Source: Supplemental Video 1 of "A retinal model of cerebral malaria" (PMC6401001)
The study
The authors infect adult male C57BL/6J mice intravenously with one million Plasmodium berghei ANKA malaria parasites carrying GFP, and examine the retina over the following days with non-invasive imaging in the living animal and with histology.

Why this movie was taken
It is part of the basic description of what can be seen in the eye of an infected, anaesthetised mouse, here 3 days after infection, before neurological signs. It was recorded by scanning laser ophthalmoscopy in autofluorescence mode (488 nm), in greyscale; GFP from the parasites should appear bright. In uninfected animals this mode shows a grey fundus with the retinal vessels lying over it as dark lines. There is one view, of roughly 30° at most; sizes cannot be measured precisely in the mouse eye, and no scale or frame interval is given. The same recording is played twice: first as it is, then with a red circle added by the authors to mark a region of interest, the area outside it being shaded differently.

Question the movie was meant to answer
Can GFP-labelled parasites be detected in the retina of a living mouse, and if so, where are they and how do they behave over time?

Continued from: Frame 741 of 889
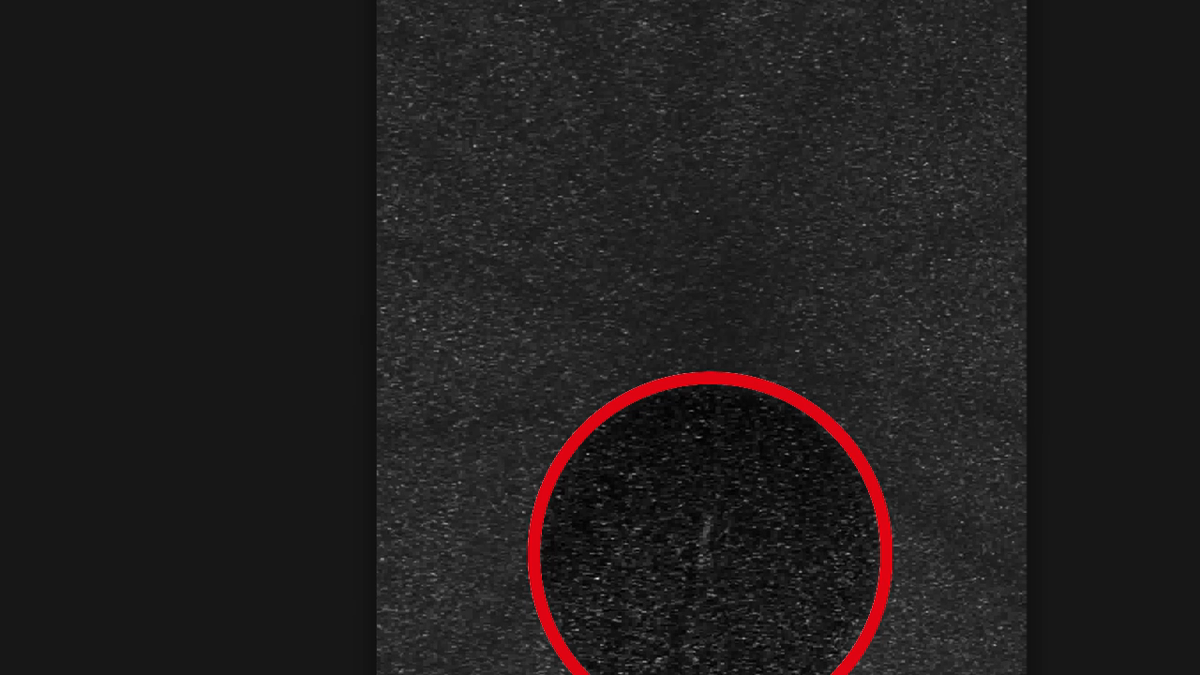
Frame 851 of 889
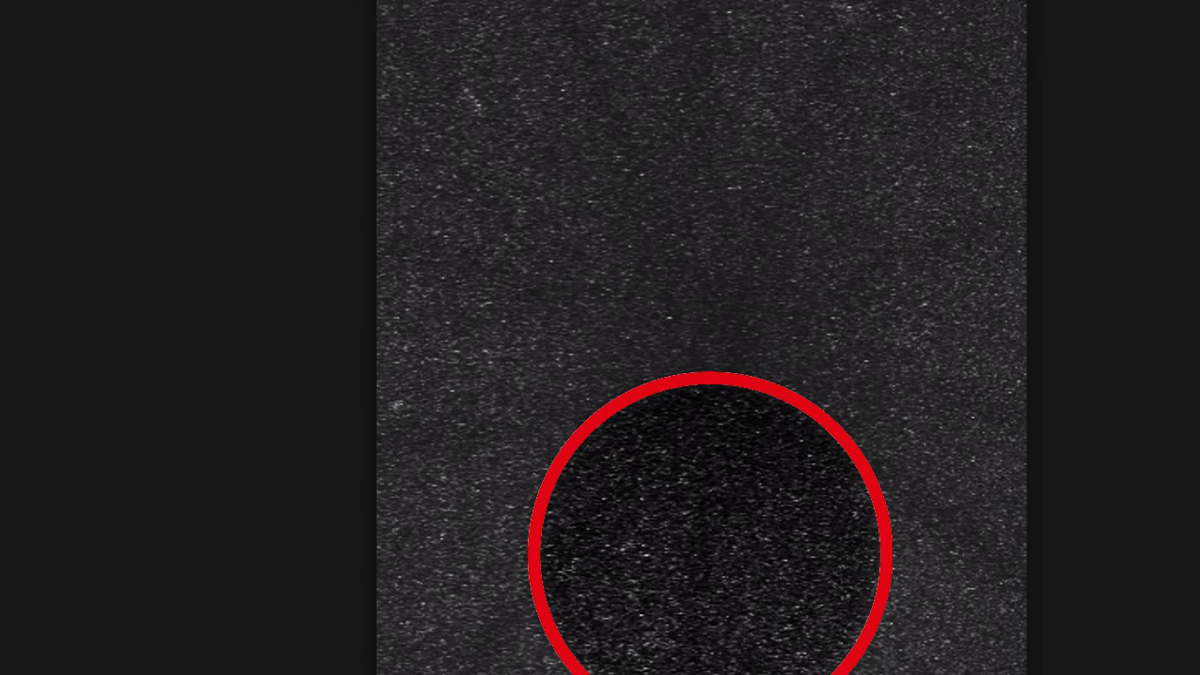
The vessel below the optic disc loses its second clear GFP-bright streak once scanning resumes: the mark is still there at frame 759 with the same surrounding specks, and gone in the next scan when they have reshuffled. No bright point remains along the vessel through frame 851, so this passage, like the first, fits an object carried off by flowing blood better than a parasitised cell held on endothelium.

The oblique dashes at frame 851 are the scan near frame 353 replayed, not new traffic. They lie along another vessel, outside the authors' circle, and remain a probable but unproven passing cell. The compact cluster in the same scan is one of the standing foci beside a vessel, present from scan to scan, and so does not record traffic at all.

The movie therefore supports sparse, transient GFP-bearing objects, probably infected red cells, within retinal vessels at day 3. It shows no object arrested within a resolved vessel and no leakage. Dim parasites lodged in capillaries could escape detection, and the origin of the standing foci is unknown.

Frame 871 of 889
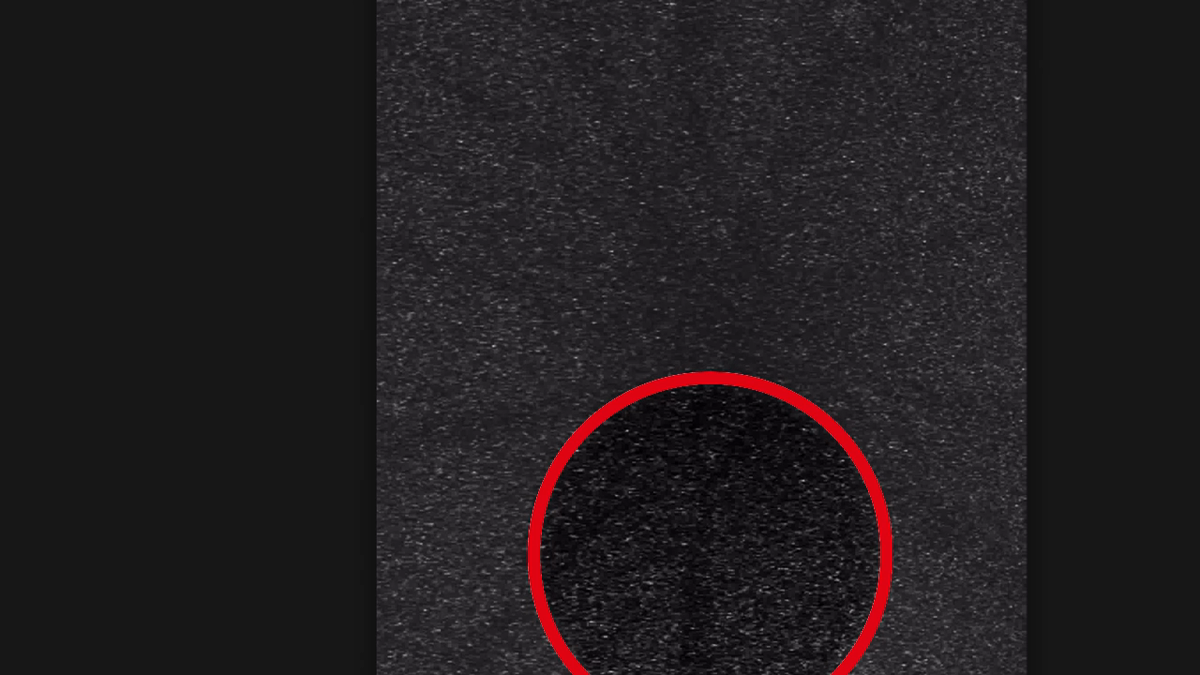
The retina shows no new event here, and its vessels end the replay carrying no GFP-bright streak. The oblique dashes present at frame 851 are gone by frame 868, as they were in the scan after frame 369 the first time, so this is the same loss shown again. It suits a cell carried on along its vessel, though one scan cannot prove that it was a cell. The compact focus beside the neighbouring vessel is dimmer than at frame 851 but still in place, so it is a standing feature of this retina and not a cell swept away.

Within the marked region, the vessel below the optic disc is again a faint dark band at frames 868 and 871. Its blood column therefore still absorbs fundus light, with no fixed bright point on its wall and no haze around it. The passages have left no visible trace, which fits cells carried through without arrest in this vessel. Where they went is unknown: they could have slowed or lodged in capillaries too dim, or too far outside this view, to detect.

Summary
Retinal arteries deliver blood from the optic disc to capillary beds, and veins return it. Haemoglobin absorbs the weak fundus autofluorescence, so the radiating vessels stay faintly dark throughout. A GFP-expressing parasite inside a red cell should shine against that blood column, drawn into a streak if carried along with the scan's sweep, but fixed if held on endothelium.

The recording holds 18 scans, each lasting about 20 video frames. The vessel below the disc shows a long, slightly curved streak in one scan (frames 89–107), a short faint mark (131–153) and a shorter clear streak (241–263), each absent from the scans before and after. These are probably infected red cells carried past in flowing blood. Dashes along another vessel (351–369) may be a further one. Three compact foci beside vessels stay in place throughout; they are not passing cells. From frame 395 the same 18 scans are replayed with the vessel marked, pausing on the two clear streaks (481–557 and 691–759). No new event occurs.

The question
The movie answers this partly. GFP-bright objects, probably parasitised red cells, can be detected at day 3 as two clear, brief streaks along one vessel below the optic disc, with two weaker probable passages, one in the same vessel and one in another. Each lasts a single scan, which indicates transient passage rather than attachment. I saw no arrest within a resolved vessel and no leakage, but dim parasites in capillaries could be hidden by noise. The movie cannot prove identity: it has no uninfected control or red-cell or phagocyte marker, and a brief reflection is not fully excluded. Without a scan interval, sweep direction or scale, flow speed and direction remain unknown.

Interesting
Three of the four candidate passages used one vessel, although its dark band is among the narrower ones, so greater flow is not the obvious reason. It runs across the scan lines, which would draw out a cell moving with the sweep; cells moving against it would be shortened and easily missed. Confidence in a real preference is low. Longer recordings with the scan rotated, plus fluorescein angiography to identify artery or vein, would test this.

The second clear streak is about 30% as long as the first, and all the marks are much narrower than the blood column. In the vessel below the disc, the long streak and the faint mark lie toward opposite sides of it. Heartbeat and position in the stream both change a cell's speed, and so its streak length. Confidence is high in the difference, low in its cause. In healthy mice these vessels average about 11–15 mm/s (PMC6516827); fast line scans synchronised to the ECG would measure speed here.

The standing foci lie beside vessels rather than in them. Aged uninfected mice have fixed autofluorescent spots from lipofuscin-filled macrophages (PMC3562441), but phagocytes holding parasite GFP would look the same. Confidence in either is low. Imaging the same eye before infection, with uninfected and non-GFP-infected mice and labelled macrophages, would separate these.

